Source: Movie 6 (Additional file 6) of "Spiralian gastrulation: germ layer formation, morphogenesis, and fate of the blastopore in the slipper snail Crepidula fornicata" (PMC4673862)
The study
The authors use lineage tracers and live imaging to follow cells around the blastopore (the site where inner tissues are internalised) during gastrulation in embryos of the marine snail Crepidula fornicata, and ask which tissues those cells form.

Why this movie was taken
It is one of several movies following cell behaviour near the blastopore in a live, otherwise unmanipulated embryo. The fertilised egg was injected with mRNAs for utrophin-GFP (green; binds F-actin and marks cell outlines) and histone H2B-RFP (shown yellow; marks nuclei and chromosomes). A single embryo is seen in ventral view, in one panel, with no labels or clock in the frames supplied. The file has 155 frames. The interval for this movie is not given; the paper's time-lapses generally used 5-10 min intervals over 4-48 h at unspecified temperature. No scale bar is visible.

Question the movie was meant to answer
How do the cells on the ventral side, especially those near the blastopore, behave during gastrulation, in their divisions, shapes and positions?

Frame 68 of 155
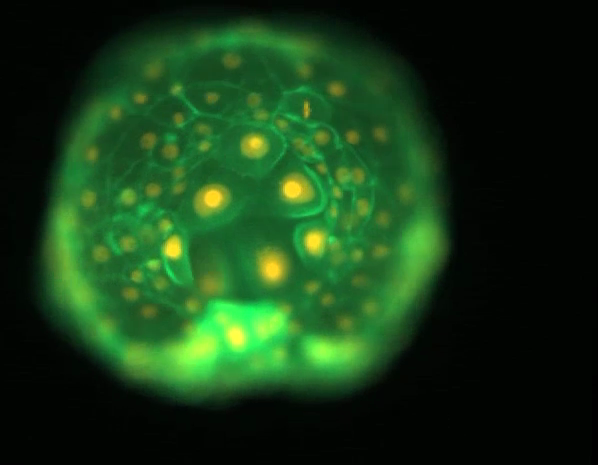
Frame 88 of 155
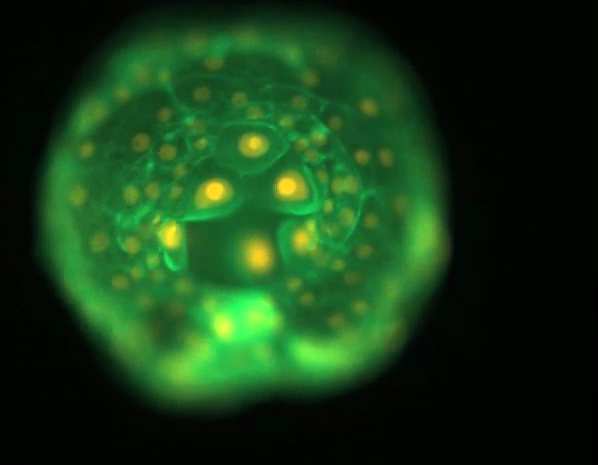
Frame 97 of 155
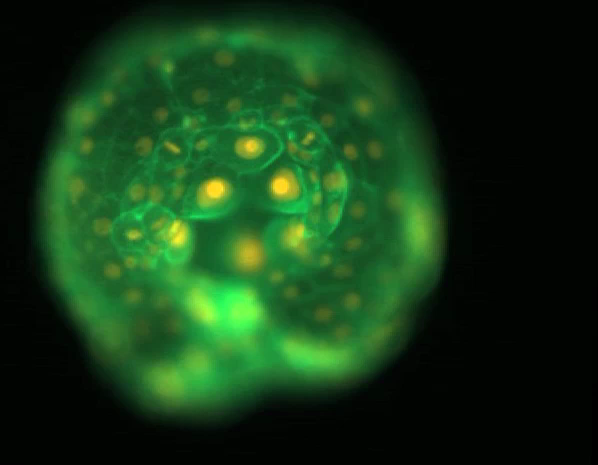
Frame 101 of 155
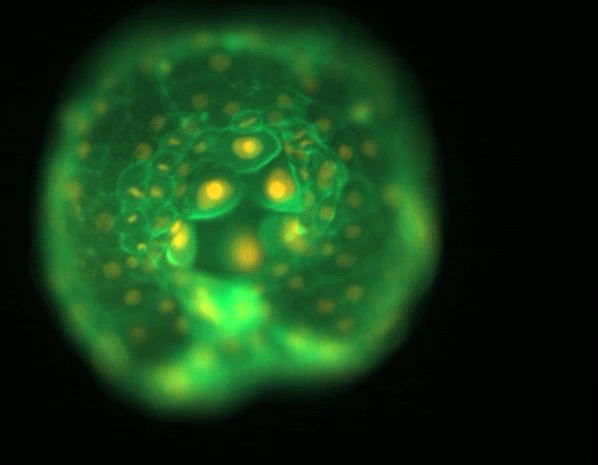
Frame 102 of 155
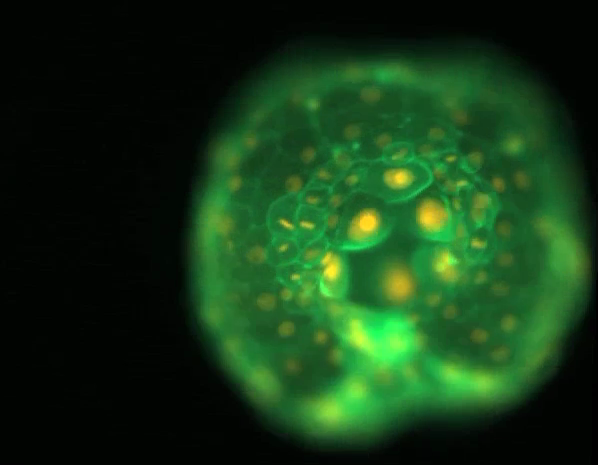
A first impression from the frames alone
Yolky cells follow a 1-2-0 mitotic timetable, with the posterior pair strongly asymmetric. Frames: one posterior nucleus collapses at 66-67, the two central nuclei at 104 and 106, and the other posterior nucleus remains a blurred interphase-like halo to 155, about 88 frames after its neighbour. This far exceeds the 2-7 frame stagger of paired lip cells. Inference: the seven large nuclei at frame 1 match in number four macromeres (4A-4D) plus 4a-4c, so the near-synchronous pair may be bilateral counterparts while the early and late cells differ by quadrant, one perhaps being 4D. Identities are not shown. The notes treat each collapse separately, but the full sequence could be a quadrant-specific clock.

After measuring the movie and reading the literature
Same yolky corner cell divides first, two embryos
In both slipper-snail embryos filmed with marked nuclei (2 of 2), the big yolky cells at the closing blastopore enter division hours apart and the image-lower-left cell goes first, but the order and spacing of the other three differ, so a fixed four-cell timetable is not shown.

What is missing comes first. No macromere was lineage-labelled, so a quadrant clock cannot be tested here; only two embryos have marked nuclei at this stage; and an indirect test in a third embryo, Movie 3, did not support the early cell.

As the blastopore of Crepidula narrows, four very large yolky cells lie exposed in it. The first reader saw their nuclei vanish at very different times and proposed a '1-2-0' timetable. The times hold. In Movie 6 the lower-left nucleus loses its compact H2B signal at frames 66-67, upper right at 103-104 and upper left at 105-106; the lower-right nucleus defocuses and stays a round halo to the end. The losses are abrupt, unlike the gradual fading of the sinking cell, and chromatin patches remain at lower left in frames 70-80. Bleaching and the stage jumps do not explain them. Fig. 9e/i gives about 5 min per frame, so the spread exceeds 7 h.

Movie 7 marks microtubules. There 3 of 4 corresponding cells show spindles, so such disappearances are mitoses. Collapse frames are lower left 134, upper left 178, lower right 198, upper right 227. The same corner leads in 2 of 2 embryos, by 37 and 44 frames, and the posterior pair is strongly asymmetric in both (at least 88 and 64 frames). Against the timetable, the central pair are 2 frames apart in Movie 6 but 49 in Movie 7 and in the opposite order, and lower right is third in Movie 7. 'One early cell' survives in two embryos; 'two together, one last' does not. A swollen cell on Movie 7's right from about frame 201 may have delayed its upper-right division.

In Movie 3, cytoplasmic darkening, which marks the lower-left collapse clearly in Movie 6, is absent. That movie is dim and glare-prone, so this is weak evidence, but it counts against a general rule; two embryos agreeing also has a one-in-four chance.

Identity is inference: 3a/3b labels and the handedness of cleavage suggest 4C for the early cell and 4D for lower right. Cause is untested.

The paper reports these macromere divisions from about 99 hpf, without order in the passages read; Figs 2, 9, 16 and Figure S9 do not mark them. Asynchronous macromere division is established one round earlier in Crepidula and Ilyanassa. Conklin's monograph could not be read. I rate this a new case of a known kind. Labelling 4C and 4D in about ten embryos would settle it.

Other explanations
1. Sinking or refocusing rather than mitosis (0.05 for LL, UL, UR in Movie 6). For: focus-stacked images, and LR does blur by sinking. Against: loss in 1-2 frames, residual chromatin, spindles at equivalent cells in Movie 7.
2. LR in Movie 6 divided unseen (0.1). For: blurred, overlapped by a lip nucleus after about 122; halo broad at 142-146. Against: round halo at 146-154, no collapse.
3. Order is random and LL first is coincidence (0.4). For: n=2, the other positions do not keep order, Movie 3 gives no support. Against: LL leads the next cell by 37 and 44 frames.
4. Injury, phototoxicity or mRNA dose alters timing (0.2 for late cells). For: a swollen vesiculated cell on the right of Movie 7 from about frame 201, so its late UR may be abnormal. Against as a full account: LL leads long before.
5. A cell-shape or internalisation trigger rather than a lineage clock (not excluded, untested): LL narrows and gains a sharp border before collapse; Movie 3 shows similar posterior borders.

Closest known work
Nearest: PMC4673862 (source; opened, passages): same divisions, said to begin at about 99 hpf and be equal; no order in the passages read. Left as new: the order and hours-long spread in two embryos, with LL first in both.
PMC3724503 (opened, passages): Crepidula fourth quartet 'born asynchronously', 3D precocious, 3A-3C later; same kind of asynchrony one division earlier, but led by D, whereas the early cell here is inferred to be C.
PMC2676505 (opened, passages): Ilyanassa; 3D divides about 430 min after first cleavage, 4abc form at 635-675 min; remaining macromeres never seen to divide in its window, so no direct comparison. Says cell cycle lengths vary predictably by identity.
PMC5603038 (opened, passages): deeper endodermal macromeres have divided by organogenesis; no order.
Conklin's 1897 monograph, which may give the fifth-quartet order, could not be read, so absence from print is not claimed.

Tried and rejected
Movie 3 test with Movie 6 as positive control: fixed corner patches of green signal. The control detects LL's collapse (LL/LR ratio 1.24 at frame 50, 0.64 at 68, 0.52 at 86). Movie 3 gives no comparable fall (minimum 0.94, at the last frame). Went against the reading; caveat: dimmer movie, fixed patches, glare from the bright posterior cells, no nuclei. An earlier visual impression of LL darkening in Movie 3 is therefore withdrawn.
Fixed-radius LR tracking after frame 122 discarded, lip nucleus captures it. LL's Movie 6 trace after about frame 86 follows the left-side nucleus; not used. The sharp round body at UL, frames 112-121, may be condensed chromatin seen along the spindle axis, unproven. First script failed for a missing module. Searches found no stated macromere order.

